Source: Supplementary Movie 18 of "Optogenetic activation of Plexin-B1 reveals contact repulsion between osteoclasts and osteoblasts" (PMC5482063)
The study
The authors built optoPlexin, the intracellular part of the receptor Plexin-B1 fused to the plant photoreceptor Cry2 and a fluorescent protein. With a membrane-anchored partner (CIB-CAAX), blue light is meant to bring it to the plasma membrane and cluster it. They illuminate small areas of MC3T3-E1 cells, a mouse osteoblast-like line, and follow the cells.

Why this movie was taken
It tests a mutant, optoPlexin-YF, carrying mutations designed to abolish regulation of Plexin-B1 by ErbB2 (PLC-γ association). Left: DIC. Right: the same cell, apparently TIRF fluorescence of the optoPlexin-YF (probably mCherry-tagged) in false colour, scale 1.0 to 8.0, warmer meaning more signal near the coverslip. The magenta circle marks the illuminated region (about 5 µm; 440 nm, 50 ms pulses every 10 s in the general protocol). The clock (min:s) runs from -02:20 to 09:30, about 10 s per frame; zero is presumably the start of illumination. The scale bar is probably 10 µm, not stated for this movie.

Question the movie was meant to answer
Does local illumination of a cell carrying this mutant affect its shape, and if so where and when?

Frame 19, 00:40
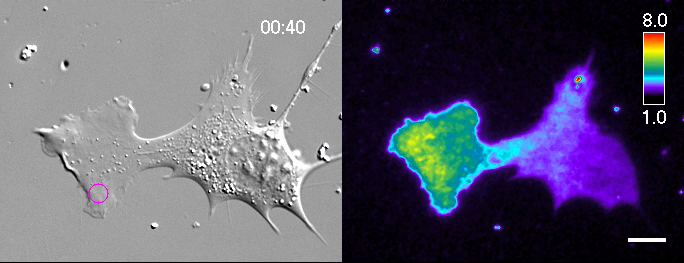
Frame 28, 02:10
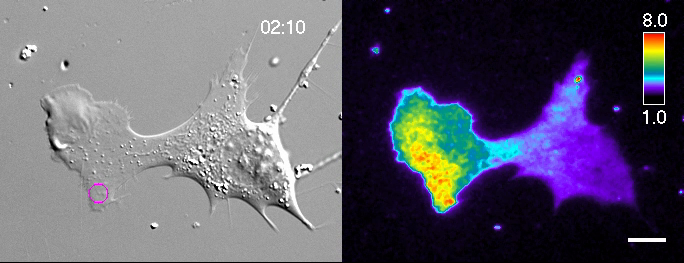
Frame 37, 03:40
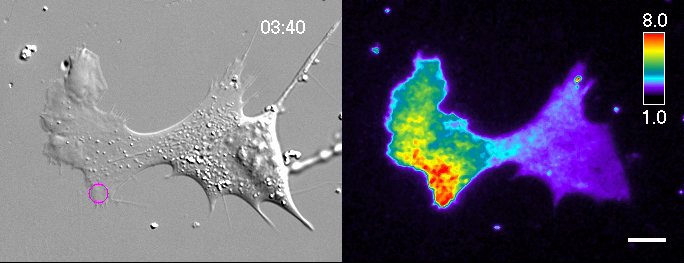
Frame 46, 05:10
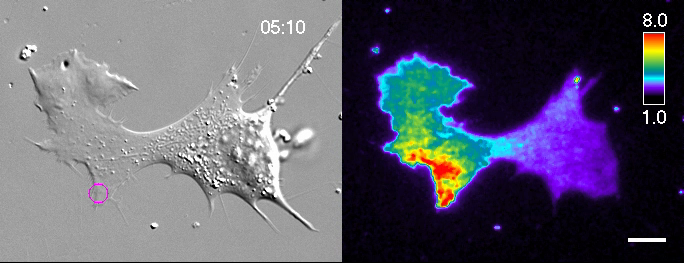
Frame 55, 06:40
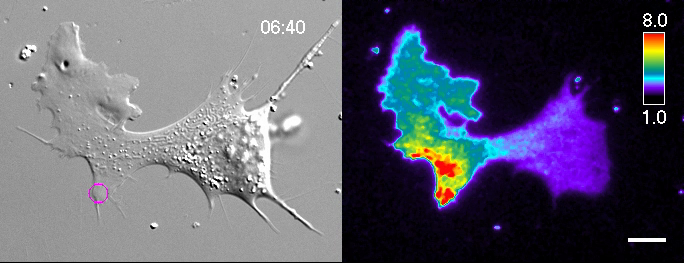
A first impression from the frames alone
Folding and protrusion seem to travel around the fan's edge, starting at the lit lobe. Seen: after light onset the strongest folds appear in sequence. The lit lobe folds at 00:20, the lagging outer margin at 00:40, the outer spike at about 01:00-01:20, the opposite margin at 01:20-01:40, the new tongue at 02:00-02:40, the ridge along its leading edge at 04:00-05:00, and the curl at the neck notch at 05:20-06:20. The notes treat these as separate ruffles. Inference: they may be one laterally travelling zone of actin activity, so the 'front turned away from light' could be the passage of a wave and not repulsion. Known: lateral protrusion waves occur in other spreading cells. Folds before light looked less ordered, so light could have reset the phase, or the order could be chance in one cell.

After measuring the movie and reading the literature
Folds already circled the cell before the light
In one bone-forming cell, folds travel along the rim at about 10 micrometres a minute, but two of them were already moving towards each other from opposite sides before the light came on, so the light did not start the travelling.

The test that would decide the light's role, mock-lit cells or light timed to different wave phases, cannot be run here, and no actin marker was imaged. What follows is one cell.

The first reader saw folds appear in order around the fan after light. I unwrapped the edge by angle and arc length. A travelling fold is there. After light it runs clockwise at 9.8 µm/min (frames 21-33) behind a patch of protruding edge that reaches the neck corner; a second patch follows from frame 34. The edge is nearly still at the fold and advances at over 5 µm/min 10-16 µm ahead.

The proposed origin is wrong. More than two minutes before light, one fold lies on the future lit side and another at the neck corner. They approach each other, and the main protruding arc between them narrows from about 34 to 4 µm by frame 15. The clockwise fold already moved at 11.1 µm/min. After a pause a new arc opens near the meeting point and travels clockwise. Travelling preceded light and was no less ordered.

The lit lobe does fold at 00:20, and fold peaks pass along that margin within about 40 s. This is faster than the main wave, overlaps an already folded stretch, and also spreads the other way. Contraction and spontaneous ruffling both fit.

How strong is it? With equal start windows, all four fold paths beat block shuffles (p 0.002-0.023), but I chose them after looking. A test on edge speed was weaker: 1 of 10 windows, and none before light. The second arc reverses in frames 49-60. So the travelling fold is better supported than a travelling protrusion.

Repetition is not established. None of five other movies passes the edge-speed test, but that test barely finds the main movie, so this is no proof of absence. S13 and S12 show modest lateral shifts.

The paper shows this cell as three stills and a one-line kymograph. Fig. 5 shows the usual local area loss for YF and, for wild type, scattered protrusion angles; Fig. 4 shows delays and one-line kymographs. I found no description of travel around the rim. Lateral edge waves are known in other motile cells; the nearest paper I opened ties peripheral ruffle waves to turns in microglia.

I conclude that in this cell intrinsic travelling folds preceded light (75%). Crediting its new front to light alone is unsafe; whether light steered or reset the travel is open (40%).

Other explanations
1) Light started the wave at the lit lobe (10%). For: the lobe fold at 00:20, then ordered fold peaks to frame 21 (p=0.023). Against: a fold left the same side at -02:10; the lobe fold also ran the other way. Test needed: mock illumination; cannot be run.
2) Light reset or steered a pre-existing wave (40%, compatible with the best explanation). For: two-way travel before, mainly one-way after; new arc at frame 19. Against: clockwise travel existed before light; the arc was already closing before light; the second arc reverses in frames 49-60. Test needed: light at different wave phases; cannot be run.
3) Independent ruffles in chance order (12%). For: edge-speed test significant in only 1 of 10 windows. Against: continuous fold paths, 4 of 4 p<=0.023, though chosen after viewing.
4) Coordinate artefact from perimeter growth (3%). It alters speeds, but angle and lab-frame positions keep the direction.
5) For the 00:20-01:00 margin fold only: contraction of the lit margin by light-driven RhoA (35%). For: fast, near simultaneous. Against: mean retraction delay is over 2 min.

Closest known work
PMC6705860 (passages opened), the nearest: peripheral ruffle waves in microglia, called essentially the lateral membrane waves of Döbereiner et al. 2006, precede turns. Same: edge ruffles linked to a new direction. Differs: cell type, about 6 s period, its table lists no propagation speed, no light.
Döbereiner et al. 2006 (Phys Rev Lett, not opened; known through that paper and the PMC3305346 reference list): lateral membrane waves in many motile cells.
PMC3305346 (passages opened): protrusions as tilted streaks and curvature waves in Dictyostelium, about 10.9 µm/min relative to the cell. Differs: amoeba.
PMC7380942 (passages opened): RhoA/Rac1 waves along the front-rear axis, not the rim.
PMC3206032, PMC6799977, PMC12113259 (search openings only): ventral actin waves; oscillator model; optogenetic RhoA GEFs.
Left as new: only that one MC3T3-E1 cell shows it, before and during optoPlexin illumination.

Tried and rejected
Origin at the lit lobe after light: rejected, a fold left that side at -02:10. Disorder before light: rejected. First shuffle test used unequal start windows for data and null; replaced by a check, where p changed from 0-0.01 to 0.002-0.013 for the main paths and the lobe fold was added. Edge-speed path test: failed as a sensitive detector, 1 of 10 windows in the main movie and 0 in five others. Lag correlation: frames 13-24 unclear, many lags in other movies near the search limit. The first lag script crashed after the lower pre-light half (9.5-10.7 µm/min at 40-60 s lags). S16 was first segmented wrongly, redone.

